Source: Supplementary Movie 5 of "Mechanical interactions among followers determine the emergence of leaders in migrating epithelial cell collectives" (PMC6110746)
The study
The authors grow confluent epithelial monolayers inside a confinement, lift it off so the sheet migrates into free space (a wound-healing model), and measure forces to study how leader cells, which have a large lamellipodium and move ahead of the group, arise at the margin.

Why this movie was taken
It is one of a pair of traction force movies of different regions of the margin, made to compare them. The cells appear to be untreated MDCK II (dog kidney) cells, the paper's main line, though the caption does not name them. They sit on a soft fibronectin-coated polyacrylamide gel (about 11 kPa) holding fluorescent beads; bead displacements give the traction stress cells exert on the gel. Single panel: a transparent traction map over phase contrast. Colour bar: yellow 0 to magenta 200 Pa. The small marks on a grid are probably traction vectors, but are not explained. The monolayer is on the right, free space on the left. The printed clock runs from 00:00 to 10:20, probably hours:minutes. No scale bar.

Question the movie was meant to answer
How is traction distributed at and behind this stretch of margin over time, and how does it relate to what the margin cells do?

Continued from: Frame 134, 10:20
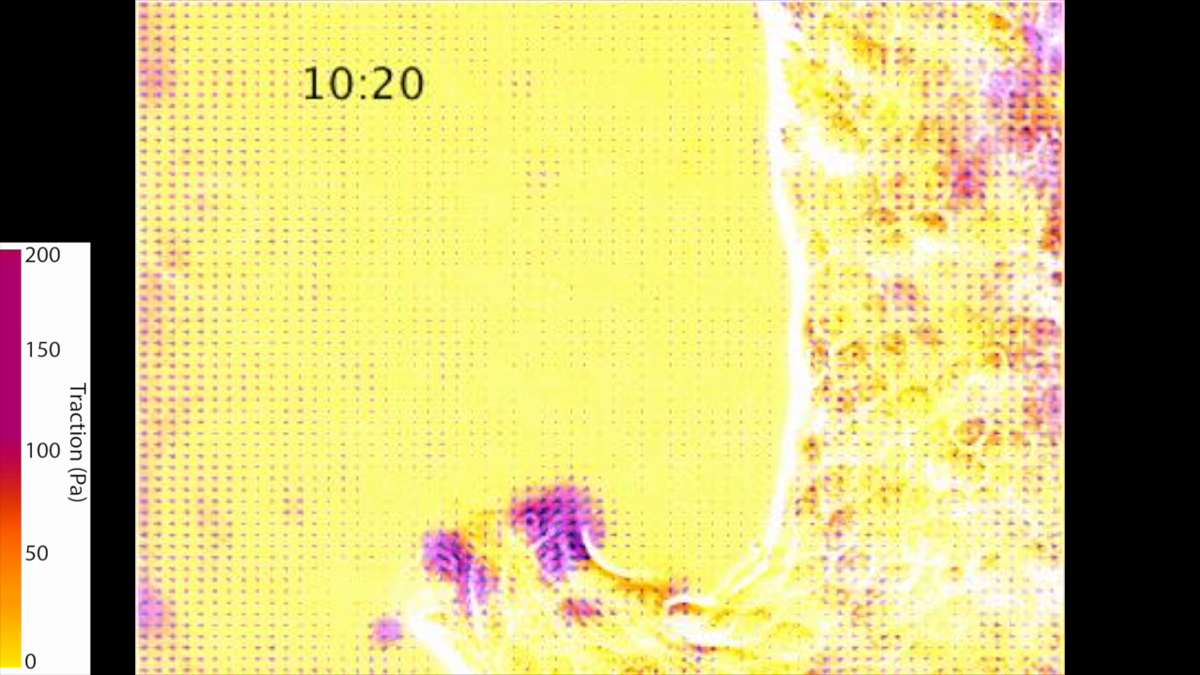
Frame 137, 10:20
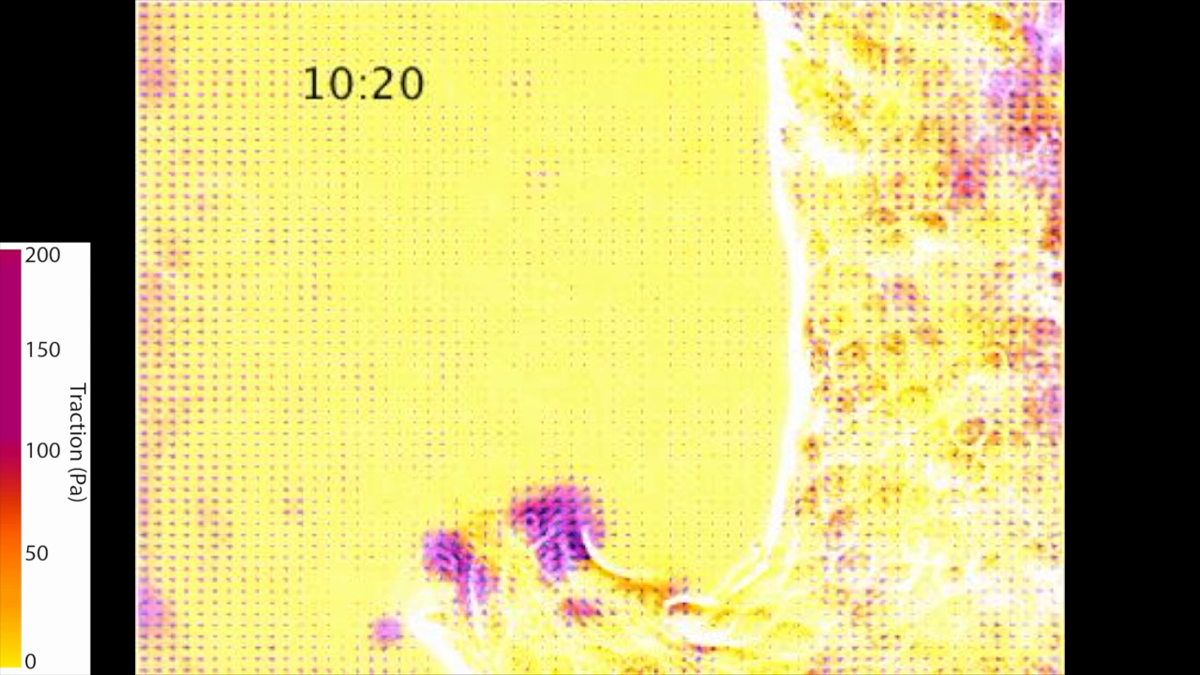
The sheet shows no further activity here, because the movie holds its last time point: the clock stays at 10:20, and the cells and traction are unchanged. This stillness says nothing about whether the grip at the finger's corner is stable; earlier patches there changed within 20 minutes.

In this final state, the finger's cells pull hardest at the corner anchor and the middle focus, around a weakly pulling interior, while most of the straight margin pulls little and followers far behind it keep patchy traction. This fits a leader loading peripheral adhesions, with deeper cells generating force separately. Apparent traction along the far border of the cell-free gel is no longer faint: it has risen gradually since about 03:00 and locally matches moderate traction under cells. No cells are visible there, so it is probably background, and part of the similar slow rise in the deepest rows, at the opposite border, may be background too.

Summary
Cells in this epithelial sheet, probably MDCK II, pull on the gel through integrin adhesions loaded by actomyosin, while junctions can pass tension between neighbours. At 00:00 the margin is nearly straight, yet multicellular groups already pull strongly, some several rows back. Followers raise their pull to a peak between 00:20 and 01:40, with strong traction (roughly the upper half of the scale) under about 18% of the visible sheet at 00:40. They then unload: about 5% at 02:40, 2% at 04:00 and none at 04:40, recovering to no more than about 4% later. Asynchronous local pulses run on top of this decline. A blunt lobe forms near the lower end by 04:00, extends until 06:20 and draws back by 07:00. An upper tip grips strongly at 06:40 and then stalls. From 06:00 traction rises ahead of the visible lower margin, and from 07:00 to 10:20 a multicellular finger, probably leader-led, advances from the lower border of the field with strong peripheral patches around a weakly pulling interior. A concave edge links it to the slower margin, whose upper part creeps only one or two cell widths in ten hours.

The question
Largely answered for this stretch. The authors describe it as a region where no leader cell forms, with lower traction in followers than behind a leader. The movie agrees: follower traction is strong only early and in patches, then mostly released, and the straight margin pulls weakly. In the companion movie of a leader-forming region, the same measure gives strong traction under about 16–31% of the sheet throughout. Early follower traction alone did not make a leader here, nor did the brief edge grip at 06:40. The finger probably belongs to the neighbouring stretch beyond the field border, so the followers behind its origin are hidden. Early strong traction near the lower end had gone more than an hour before the finger, so a causal link is unproven. One region of each kind, without perturbation, cannot show cause, and slowly rising background along the field borders makes late traction in the deepest rows less certain.

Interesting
The sheet's strong traction disappears within about three hours of its peak, while the map still reports strong pull under the later finger, so detection was not lost. Followers may have lowered myosin activity or shifted load to junctions. The decline is clear, its cause is not. Monolayer stress maps of this same region, with a RhoA or myosin light chain sensor, would separate these.

The finger keeps advancing at 09:40 as its traction in view falls by about 40%, then regrips by 10:00. Protrusion and contraction may alternate, so peak traction need not set speed. Confidence is low to moderate: this is one dip, sampled every 20 minutes, in a finger cut by the field border. Faster imaging of paxillin and F-actin with traction would test it.

A strong anchor sits where the concave edge meets the finger (09:40–10:20). In other MDCK colonies, concave edges assemble actin cables and convex ones focal adhesions (PMC10482382), so a cable along this edge could end at the anchor and help draw the margin forward. The anchor is clear; the cable is a guess, and moderate traction under the edge suggests crawling contributes. Myosin imaging and laser cuts along the edge, watching for recoil and loss of anchor traction, would test it.

